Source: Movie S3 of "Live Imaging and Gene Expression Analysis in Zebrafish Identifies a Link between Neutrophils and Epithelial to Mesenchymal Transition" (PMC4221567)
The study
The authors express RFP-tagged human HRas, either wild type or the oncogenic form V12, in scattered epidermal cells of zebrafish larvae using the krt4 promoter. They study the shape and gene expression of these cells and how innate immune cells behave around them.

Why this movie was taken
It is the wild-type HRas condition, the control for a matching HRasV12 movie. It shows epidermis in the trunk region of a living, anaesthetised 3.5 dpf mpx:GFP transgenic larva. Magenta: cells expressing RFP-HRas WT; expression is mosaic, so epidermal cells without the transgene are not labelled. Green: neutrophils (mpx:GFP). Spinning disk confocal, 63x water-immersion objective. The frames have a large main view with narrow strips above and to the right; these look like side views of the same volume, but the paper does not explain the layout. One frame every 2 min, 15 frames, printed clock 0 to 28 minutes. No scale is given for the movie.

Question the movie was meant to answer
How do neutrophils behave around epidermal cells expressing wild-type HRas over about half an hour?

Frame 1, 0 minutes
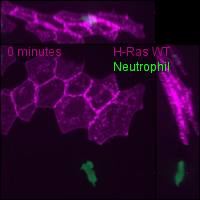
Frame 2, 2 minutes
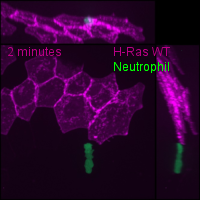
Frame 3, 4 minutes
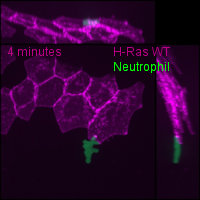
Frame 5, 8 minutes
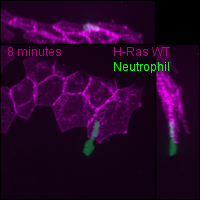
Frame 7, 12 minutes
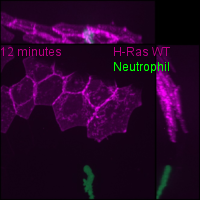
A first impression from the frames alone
The neutrophil shuttles along one narrow lane and re-enters the patch along the same line. Seen: approach (0-8 min), retreat (10-14 min) and return (16-22 min) all run along nearly one line, with little sideways displacement of the body despite side branches. The second arm also follows almost the same line inside the keratinocyte as the first. Sideways travel begins only after 22 min. Inference: a hidden track (basal-cell borders, a nerve, a matrix fold or a channel opened by the first passage) may guide the cell. A point-like cue or directional memory could give the same path. This goes beyond the noted return to the same corner, because the whole route is shared.

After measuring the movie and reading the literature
A neutrophil retraces one narrow lane in skin
In one film of fish skin, the single neutrophil present went up, back and up again along nearly the same slightly bent path, to within about one micrometre sideways and in depth, as if something in the tissue, or left by the cell, held it to a lane.

Whether the lane was there before this cell, and what it is made of, cannot be tested in this movie. What follows rests on one neutrophil, three legs and two reversals.

The neutrophil approaches a patch of keratinocytes carrying wild-type HRas, pushes an arm under the corner cell, backs out, and about ten minutes later comes in again. The first reader said that all three journeys share one narrow line. They do, closely though not perfectly.

After removing tissue drift with the labelled patch, the cell's centre covers 51 pixels along its path and 6 across. From bars elsewhere in the paper I infer about 0.7 um per pixel. The return midline differs from the approach by about one pixel over 64 rows, bend included, and sliding the legs worsens the match. The second arm covers 94-96% of the first. Depth agrees to 0.7 pixel between approach and return, meeting the reader's own refutation test. The retreat fits the approach less well (1.3-1.4 pixels in position and depth). Below the bend, the approach midline predicts the return only modestly better than a straight line does (1.15 against 1.61 pixels).

A persistent cell with two clean reversals can make so thin a path in up to 6% of simulations with 10 degrees of turning noise. It retraces itself as closely in only 0.4% at that noise, and 2% at 5 degrees. These tests were designed after seeing the path. Some guidance is therefore the better reading, but its cause is inferred. It is not a labelled surface-cell border, because the lane crosses the body of the corner keratinocyte. A myoseptum or a run of basal-cell borders would fit; so would a channel opened by the first passage.

No other movie repeats it at this precision (0 of 3 opened). In the HRasV12 movie neutrophils return to one arc, but shifted positions fit as well or better, which counts against fixed lanes there. The macrophage movies cannot test it.

The paper draws this track in Fig 3A, legs overlapping, and uses it only to say that neutrophils are not recruited. Figs 4 to 6 hold no track of this kind. The nearest work describes neutrophils using myoseptal collagen as highways in larval skin, and keratinocytes forming a maze. What is left as new is one measured out-and-back retrace. Filming with basal-cell and collagen labels from before first entry would show whether the lane precedes the cell.

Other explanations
(1) Straight persistent motion with two clean reversals, no lane: about 12%. It can give the thin path (6% of runs at 10 deg turn noise, 1.7% at 15, 0.5% at 20; the cell's own non-reversal turns are all within 17 deg) but rarely the close retracing (0.1-0.4% at 10-15 deg). Both nulls were chosen after seeing the path and assume independent turns. (2) A channel or footprint left by the first pass: about 15%. It fits the same data equally well; untested. (3) A point-like cue near the corner, alone: about 6%. It explains return but not backing out along the same bend, and the cell passes on at 24 min. (4) Artefact of drift, projection or repeated frames: about 2%; drift removed, depth checked, every frame differs from the last and outlines differ between legs. (5) Two different neutrophils: about 3%; one cell per frame, but not excluded at frames 5-6 or 8-9. It would remove memory and favour a tissue lane.

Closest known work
Nearest: PMC6581915 (opened by passages): neutrophils and macrophages in larval zebrafish flank move along myosepta, 'highways' of collagen, and use existing gaps. Same tissue and guidance; the passages read show no single cell retracing its route, and here no myoseptum is visible. PMC12889812 (preprint, opened by passages): keratinocytes confine neutrophils in an epithelial maze and they prefer the path needing least reorientation; no out-and-back retracing in the passages read. PMC12140350 (opened by passages): neutrophils deform basal keratinocytes in larval skin; pioneer and trailing cells in a soft channel in vitro. PMC8257581 (opened by passages): MDCK cells on printed lines reverse at the edge of their own footprint; not neutrophils in tissue. PMC12880755 (opened by passages): model of branched cells in networks, including turning back at junctions. Left as new: a measured out-and-back-and-out retrace by 1 neutrophil.

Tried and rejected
Drift as the cause (corrected). A visible track in stretched red, green and blue backgrounds: none beyond the neutrophil and its bleed, which without labels is not evidence of absence. Labelled surface-cell borders as the lane: rejected. Side branches at fixed junctions: large ones at y 141-153, 162 and 172 in different frames, little repetition. S4 arc reuse: not position-locked, crowded cells, uncertain drift. Lane no better than a line: tested; clearly better over all rows, modestly below the bend. Ten literature searches found no report of one neutrophil retracing its route in larval epidermis; they match titles and abstracts only.

